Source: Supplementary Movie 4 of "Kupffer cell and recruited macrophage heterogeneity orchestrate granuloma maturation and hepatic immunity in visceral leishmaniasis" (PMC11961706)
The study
The authors infect mice intravenously with the parasite Leishmania infantum and follow the liver over weeks. Infection leads to granulomas, organised clusters of macrophages and other immune cells. They ask which macrophages, resident (Kupffer cells) or recruited from blood monocytes, take part, where they sit relative to the sinusoids (the small liver blood vessels), and what they do.

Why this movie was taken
To examine the state of the sinusoids and the blood in them during early-stage infection. It is intravital confocal imaging of the surgically exposed liver of an anaesthetised wild-type mouse, 3 weeks after infection. Antibodies were injected into the blood: Ter119 marks red blood cells (red), F4/80 marks macrophages (green), and the sinusoids are blue (anti-CD31, a vessel-wall marker). Single panel. The printed clock runs from 0 to 26.505 s over 58 frames, about 0.47 s apart. Scale bar 100 µm. Movie 5 is an animation version of this one.

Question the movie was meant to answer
Where are red blood cells, and how do they move, relative to the sinusoids and the F4/80+ macrophages?

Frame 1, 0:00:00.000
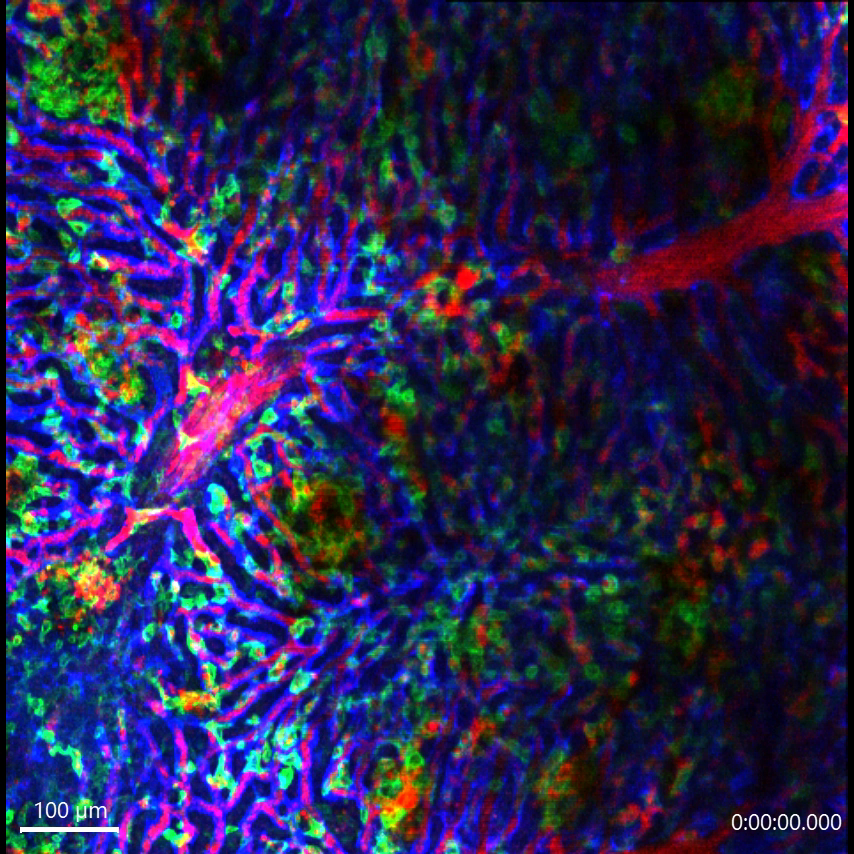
The liver receives blood from the portal vein and hepatic artery and passes it through sinusoids, narrow vessels between plates of hepatocytes, into central venules. Kupffer cells, the resident macrophages, normally sit in the sinusoid lumen, where they sample blood and clear particles and ageing red cells. *L. infantum* lives inside macrophages, and infected foci attract other cells to form granulomas. The movie asks whether blood still flows past and through these foci.

At three weeks, much of the vascular bed looks intact. CD31-lined sinusoids run between unlabelled hepatocyte plates and converge on a wider vessel, probably a central venule, and Ter119+ red cells fill many of them as near-continuous columns. Streaks along the wider vessel suggest flow, which later frames must confirm. Many F4/80+ cells lie singly along the sinusoids, as Kupffer cells would, though F4/80 alone cannot exclude monocyte-derived macrophages.

Elsewhere F4/80+ cells gather in clusters up to nearly 100 µm across, probably granulomas, where the orderly sinusoid pattern is lost. Several contain clumped Ter119 signal, some overlapping F4/80. These red cells could be stalled in distorted vessels, held against macrophages or engulfed by them; a single optical section cannot distinguish these. Dimmer regions probably lie deeper or out of focus, so weak CD31 there need not mean vessel loss.

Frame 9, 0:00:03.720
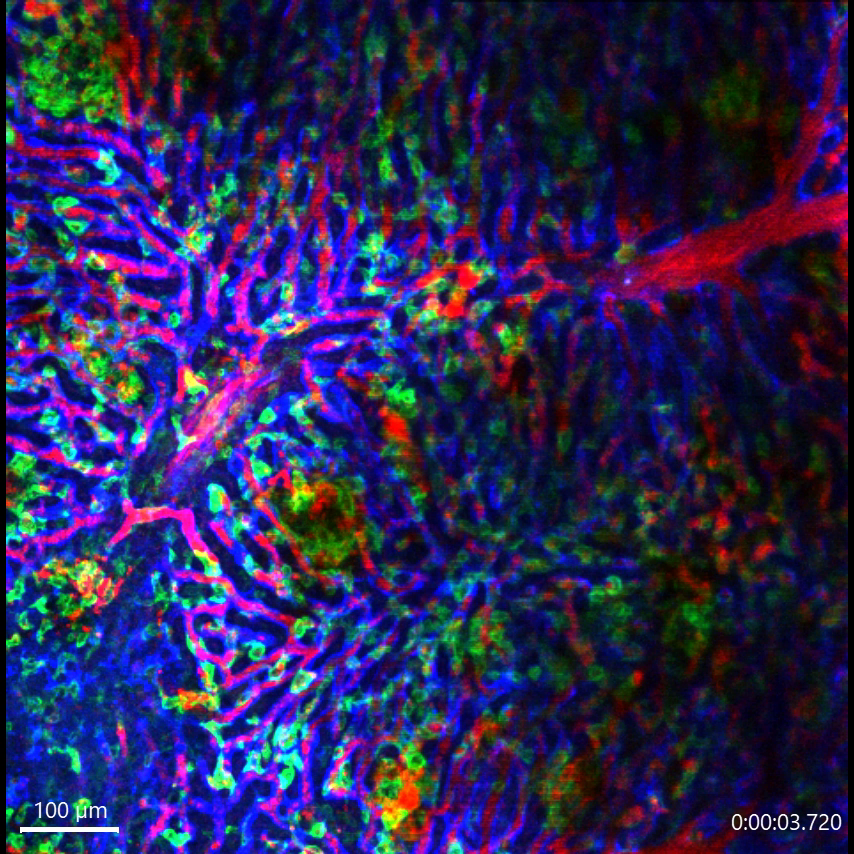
Red cells seem to be in two states: passing through the open vessels, and held in or beside the macrophage clusters. In the wide vessels, the fine Ter119 streaks rearrange from frame to frame. In many sinusoids the Ter119 filling also changes between frames while their CD31 walls barely change, which is what passing red cells should do. No column can be followed as it advances, so at two frames per second speed and direction stay unresolved.

By contrast, the compact Ter119 clump among F4/80+ cells between the two wide vessels keeps its place and outline for the full 3.7 s, as does the one in the cluster near the lower edge. Those red cells are therefore probably stalled, adherent or engulfed. An ordinary vessel can look the same: the branch just below the left-hand vessel, packed with Ter119, also holds its outline, so stalling may not need a macrophage cluster, although its signal is too strong to show individual cells moving inside.

The tissue is also shifting steadily in depth: sinusoids at the lower left fade together with their CD31. The thinner Ter119 signal in the adjacent wide vessel and its neighbouring cluster is thus not good evidence of emptying.

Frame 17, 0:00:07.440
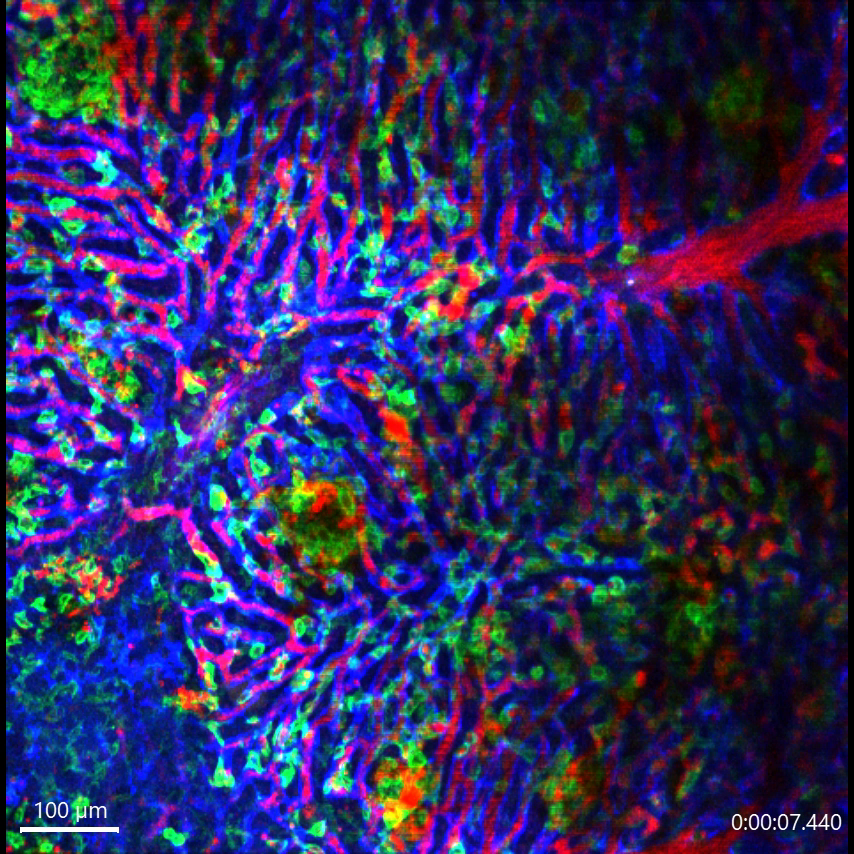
The macrophage clusters still hold their red cells. The Ter119+ masses in the clump between the wide vessels, in the large cluster below the left-hand vessel and in the one near the lower edge keep their positions for 7.4 s, with only small changes in shape, while Ter119 in many sinusoids nearby changes from one frame to the next. A constantly refilled vessel could also keep its outline, but the irregular shapes and F4/80 overlap favour retained cells, probably trapped, adherent or engulfed.

The stall extends beyond the clump. The Ter119 columns on its far side, in the short sinusoids that lead toward the right-hand vessel, keep the same branched outline and gaps through these seconds, just as the clump does. They are filled but show no sign of flow, so the clump and the vessels joined to it may form one blocked or very slow stretch. Sinusoids above them and the right-hand vessel still vary between frames, so the surrounding bed is not shut down.

The apparent refilling of the upper sinusoids is mostly a depth shift, because CD31 sharpens along with Ter119. The left-hand vessel's Ter119 fades over the same seconds as the tissue below it defocuses, so it need not have lost blood.

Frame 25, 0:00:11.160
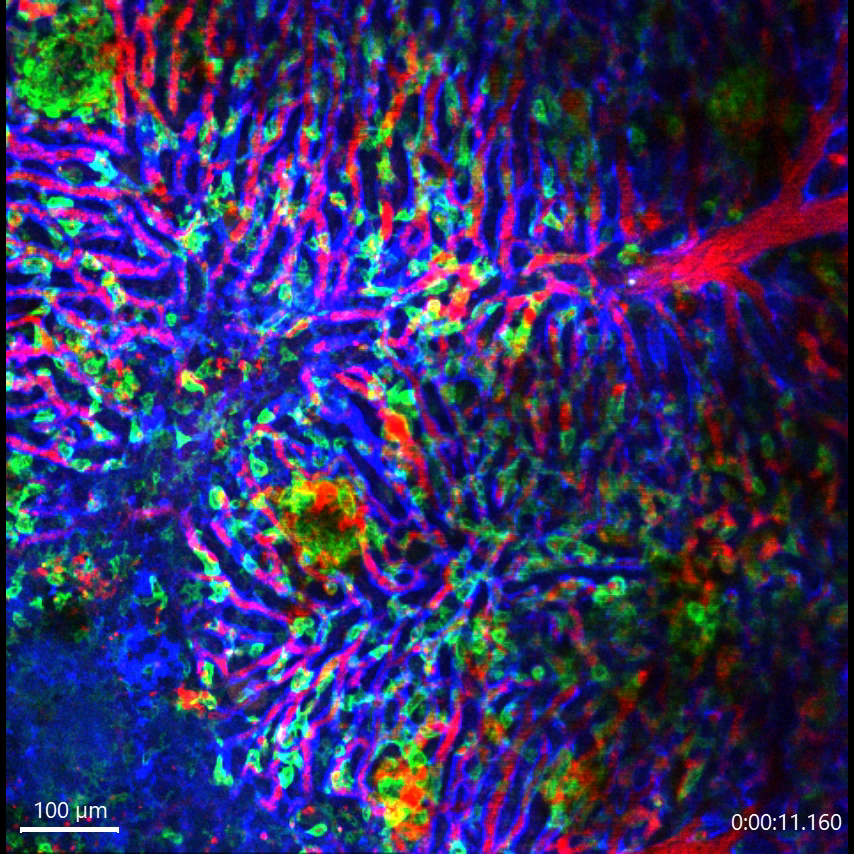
The red cells in the macrophage clusters stay put for a further 3.7 s, 11 s in all. The Ter119+ masses in the large cluster below the left-hand vessel and in the lower-edge cluster persist even as the tissue changes depth, so they probably extend through several micrometres. In the former, Ter119 lies mainly along one side, around a dim core, rather than evenly through it.

The upper-left F4/80+ cluster, now sharper, contains little Ter119, so clusters may differ in vessel access or red-cell uptake, though only one optical plane is seen. Blood beside it is not simply flowing past, however. Several red-cell-filled sinusoids along its edge keep their Ter119 shapes and gaps from frame to frame, whereas columns a little farther away keep changing. Red cells there are probably stalled or very slow, perhaps because the cluster narrows or diverts these vessels.

The left-hand vessel and its adjoining branch lose Ter119 gradually as nearby sinusoids give way to diffuse CD31 haze, while sinusoids higher up sharpen. A plane drifting toward the liver surface would explain both, without any stoppage. The right-hand vessel stays filled with shifting Ter119 streaks, consistent with continuing flow.

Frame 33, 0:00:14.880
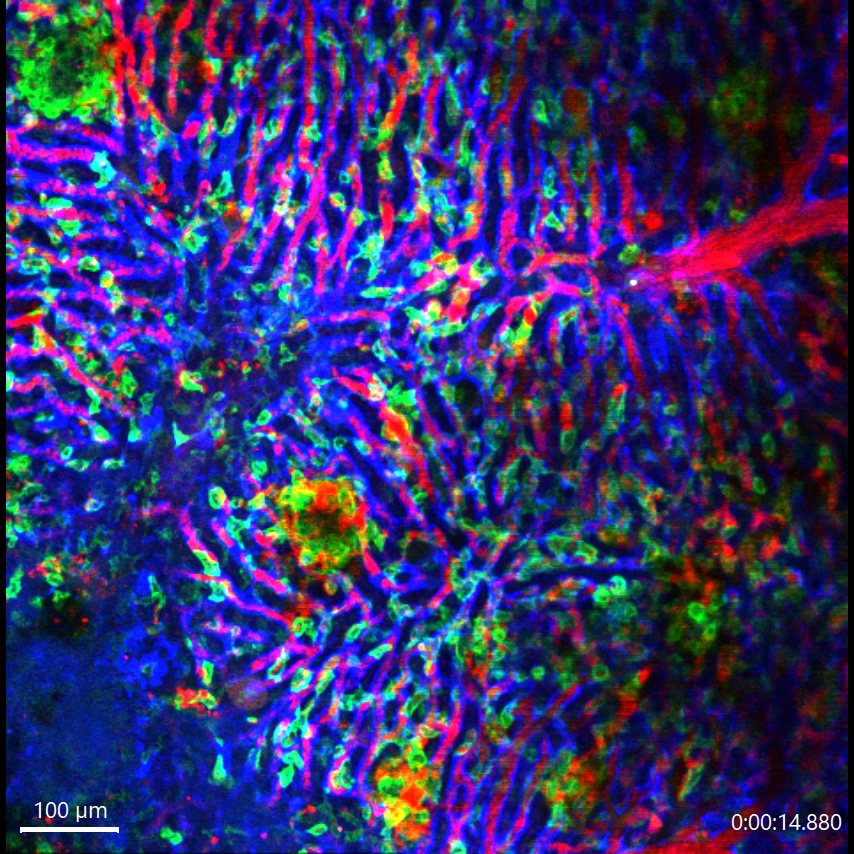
The retained red cells remain in place for a fourth interval, nearly 15 s in all. In the large cluster below the left-hand vessel, the Ter119+ masses keep their arrangement around the dim core, and F4/80+ cells around them hold position. Such lasting stability favours trapped, adherent or engulfed cells over a refilled vessel, but still cannot separate those three.

Retention also seems to occur on a smaller scale. Along the faded left-hand vessel, a row of Ter119+ spots, each about the size of one to a few red cells, stays beside scattered F4/80+ cells. These are probably red cells caught on or in macrophages, though fragments are possible.

Flow in the open bed is now directly visible. In a slanting sinusoid at the far left, a red-cell column about 60 µm long is present in one frame and almost gone in the next, at 14.9 s, while CD31 and the macrophages beside it stay clear. The vessel has not left the plane; its red cells have passed on and mostly plasma has followed. If the column left through one end, its last cells travelled at roughly 130 µm/s or more. Neighbouring columns also break up and rejoin between frames, as expected of red cells arriving unevenly, and the right-hand vessel keeps its shifting streaks.

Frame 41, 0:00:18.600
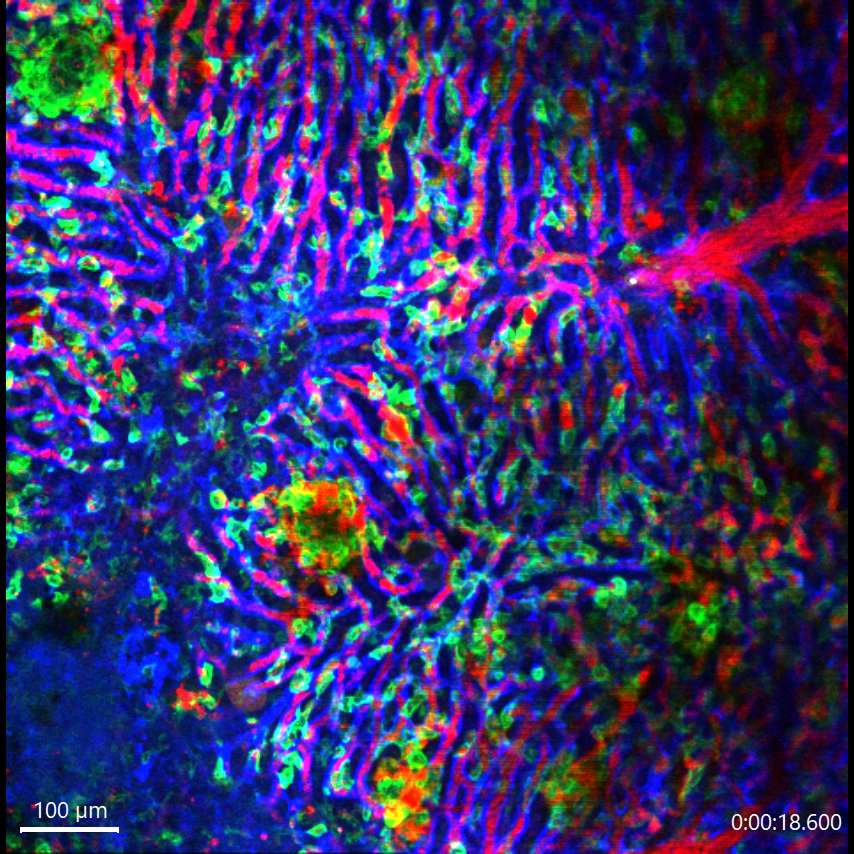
Red cells are also retained outside the large clusters, inside otherwise orderly sinusoids. Below the clump between the wide vessels, an elongated Ter119+ mass bordered by F4/80+ cells has stayed in place throughout. A shorter block, about 25 µm long, lies farther right beside another F4/80+ cell; it was dim at first and has held its position as it came into focus. Each is large enough to hold several red cells, and both lie along the vessel's course, so they are probably local plugs or red cells bound to macrophages; engulfment is also possible. The large clusters keep their red cells too, now for 18.6 s, and the row of small Ter119+ spots along the faded left-hand vessel keeps its main members.

The open bed behaves quite differently. The slanting far-left sinusoid stays nearly free of red cells until 17.2 s, then fills again by 17.7 s, with its CD31 walls visible all along. Red cells therefore skipped this vessel for nearly 3 s and returned, as when blood is briefly shared out to neighbouring channels or a cell holds up the inflow; the cause is not visible.

The right-hand vessel still carries shifting Ter119 streaks. Of the smaller vessels at its near end, those running above and below vary between frames, but the columns leading from the clump remain filled and fixed, so flow there is locally held up.

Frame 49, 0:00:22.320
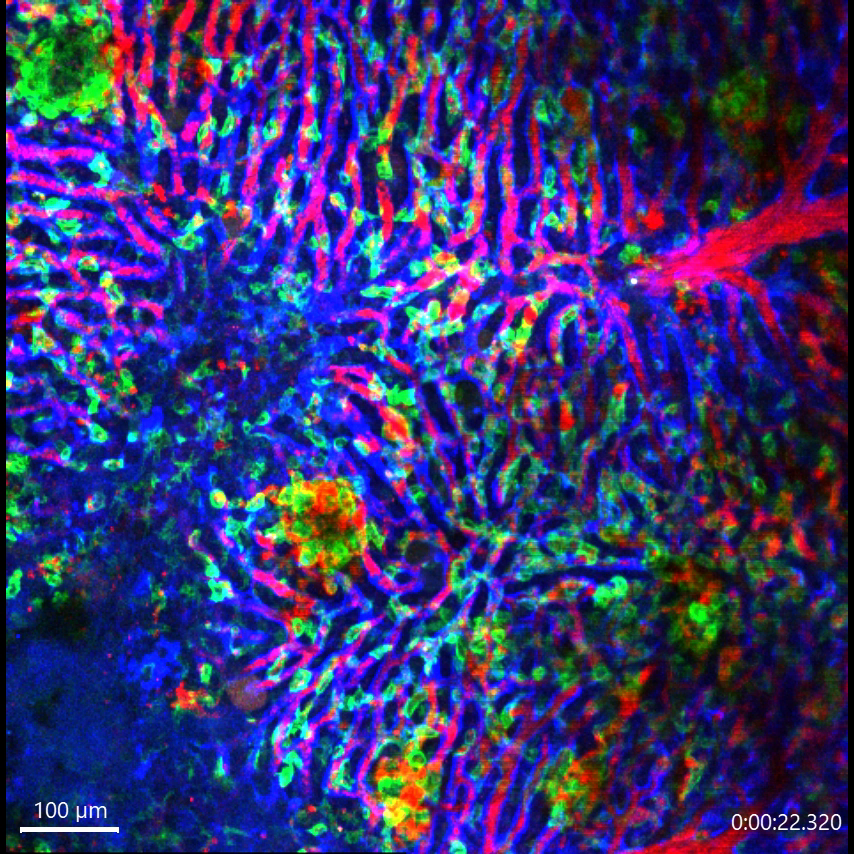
Red cells keep moving through open channels while others stay fixed a few tens of micrometres away. In a sinusoid running down from the near end of the right-hand vessel, the Ter119 column brightens and thins between frames while its CD31 wall stays visible. That fits red cells passing in uneven batches, and plane drift is too slow to explain much of it. The vessel's streaks still shift. Meanwhile the elongated mass and shorter block described earlier hold their places, the elongated one now for over 22 s.

A compact Ter119+ mass just above the right-hand vessel, which came gradually into focus over roughly the first 13 s, is equally fixed but shows little F4/80 overlap. It could be a local plug, or a steadily filled vessel cut across, so persistence alone does not establish macrophage capture.

In the large cluster below the left-hand vessel, F4/80+ cells and Ter119+ masses now interleave across more of the area. The dim core I described is therefore probably partly plane-dependent, and red cells seem to lie among the macrophages as well as along one side.

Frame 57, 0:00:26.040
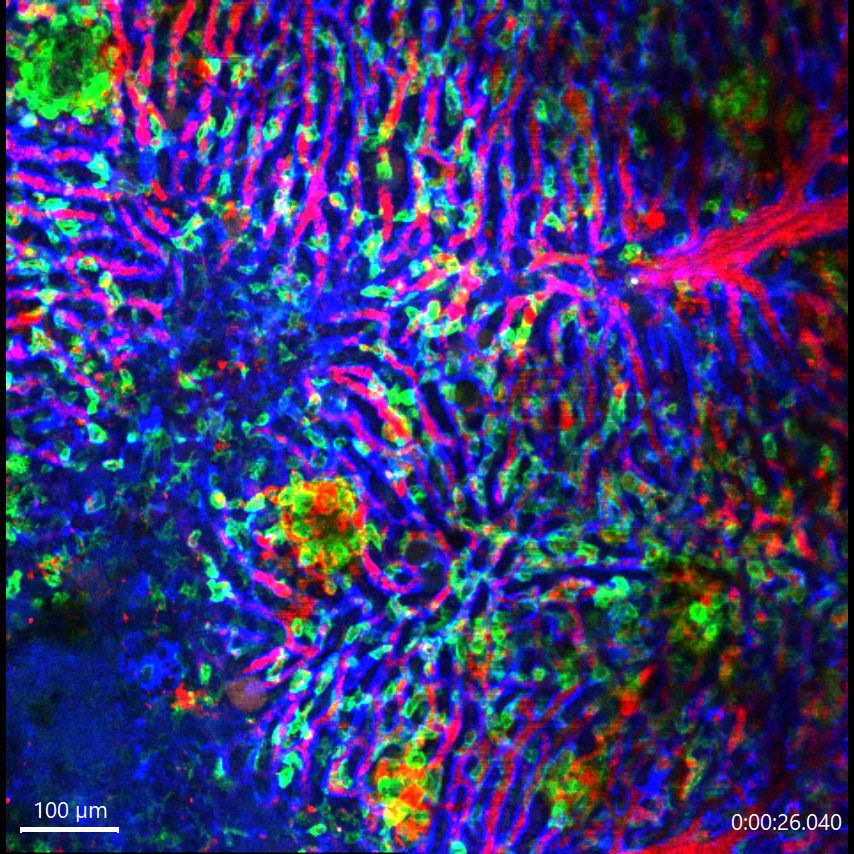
The system ends as it began: blood passes through the open bed while red cells stay held at the macrophage clusters, now for 26 s. In the right-hand vessel, Ter119 streaks keep rearranging, and the tapered near end thickens and thins between frames, as expected where red cells pass in uneven batches between it and the sinusoids; which way they travel cannot be read. The descending sinusoid remains filled and changing. The elongated mass, the shorter block, the Ter119+ masses in the large clusters and the columns leading from the clump do not move.

The labelling adds a clue. Because the antibodies were injected into blood, the retained Ter119+ cells and surrounding F4/80+ cells probably had access to circulating antibody, or the red cells were labelled before capture. This suggests that clusters contact the bloodstream, but does not prove that they lie inside sinusoids. The upper-left cluster still has an F4/80+ rim, a dim core and little Ter119. Its core may contain F4/80-low cells, as the cores of some *L. donovani* granulomas do at two weeks (PMC2837408), or antibody may penetrate poorly. Trapping, adhesion and engulfment remain unresolved.

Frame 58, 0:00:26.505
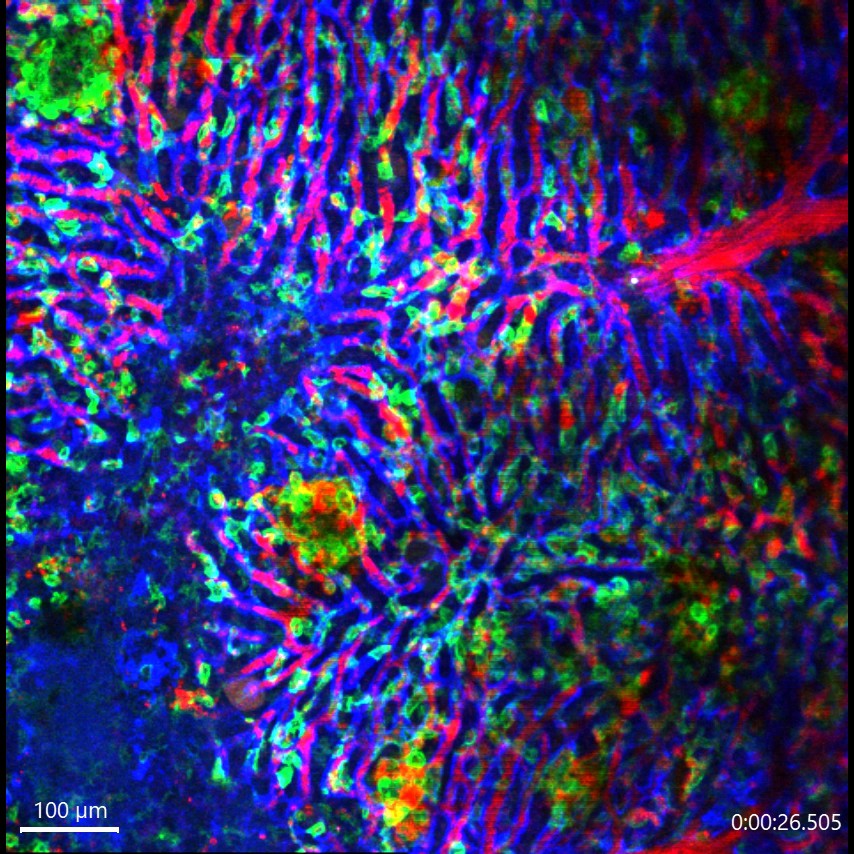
Over this last half second, blood keeps passing through the open bed and the red cells at the clusters stay held. In the right-hand vessel the Ter119 streaks have rearranged again, while the main Ter119+ masses in the large cluster below the left-hand vessel and in the lower-edge cluster keep their places.

At the lower-left margin of the large cluster, Ter119 rises in the sinusoids while their CD31 and the F4/80+ cells beside them hardly change. The plane has stepped back a little, but a vessel that merely came into focus should gain CD31 as well, so this is mostly a fresh batch of red cells. One sinusoid there has filled and thinned in the same way throughout the movie. Perfused vessels therefore run within a few micrometres to tens of micrometres of the cluster, and some Ter119 at its margin that I counted as retained may belong to them. The Ter119 among the F4/80+ cells is less easily explained that way.

The movie therefore supports local red-cell retention beside perfused sinusoids, but not whether those cells are trapped, adherent or engulfed.

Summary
The liver passes blood through sinusoids lined by CD31+ endothelium, where macrophages can touch and clear passing cells. Three weeks after *L. infantum* infection, many F4/80+ cells still lie singly along ordered sinusoids, while others form clusters, probably granulomas. From 0 to 26.5 s, Ter119+ red cells behaved in two ways. In the right-hand wide vessel and in many sinusoids, Ter119 changed from frame to frame while the CD31 walls stayed steady, as flowing cells would do. In one far-left sinusoid a 60 µm red-cell column left within half a second, the vessel stayed nearly empty from 14.9 to 17.2 s, and it was full again by 17.7 s. In several clusters, including the large one below the left-hand vessel and the one near the lower edge, Ter119+ masses held their places throughout. Red cells were also fixed in smaller masses beside F4/80+ cells and in some filled sinusoids next to clusters. The fixed masses in the clusters were already present at 0 s, so the movie shows persistence, not how they arrived. The left-hand vessel's loss of Ter119 by 14.9 s and the clearer upper sinusoids mostly reflect a slow, steady change of optical plane, so neither shows stopped or restored flow.

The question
The movie answers it partly. Red cells lie within CD31-lined sinusoids, in the wide vessels, and in or beside many F4/80+ clusters. Movement is visible both as shifting streaks in the right-hand vessel and as filling and emptying of individual sinusoids. The emptied far-left column implies roughly 130 µm/s or more if it left through one end, but at about 0.47 s per frame single cells cannot be tracked and direction stays unknown. Fixed red cells lie among F4/80+ cells and also in vessels that look open: the short columns between the clump and the right-hand vessel, and several along the edge of the upper-left cluster. A filled sinusoid is therefore not proof of flow. Retention is local, and perfused vessels run close to it. One drifting plane cannot show whether the held cells are trapped, adherent or engulfed, or whether clusters lie inside sinusoids. In a related infection, *L. donovani*, red-cell engulfment was common in spleen macrophages but not detectable in liver at 24 weeks (PMC4778860), so engulfment should not be assumed here. Without an uninfected control, infection cannot be named as the cause.

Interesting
First, clusters differ in red-cell content. The upper-left one has an F4/80+ rim, a dim core and little Ter119, while the large one has Ter119 among its macrophages. They may differ in age, blood access or uptake. The difference is clear in this plane, its cause is not; three-dimensional imaging with a plasma tracer and parasite label would test it.

Second, some sinusoids beside clusters stay full of red cells that do not visibly move, and smaller masses persist beside F4/80+ cells within orderly sinusoids. These could be vessels squeezed by the cluster, early sites of macrophage capture, or simple plugs. I am fairly sure of the persistence and unsure of the cause. Faster imaging, a plasma tracer, macrophage depletion and electron microscopy could separate these.

Third, a roundish, faintly and evenly signalling body, roughly 35 to 45 µm across, appears among the lower-left sinusoids from about 7 s and stays to the end, probably revealed by plane drift. Fainter similar bodies appear among the upper-left sinusoids. They could be autofluorescent or injured hepatocytes that let antibody in. This is a guess; unstained controls and a cell-death dye would test it.

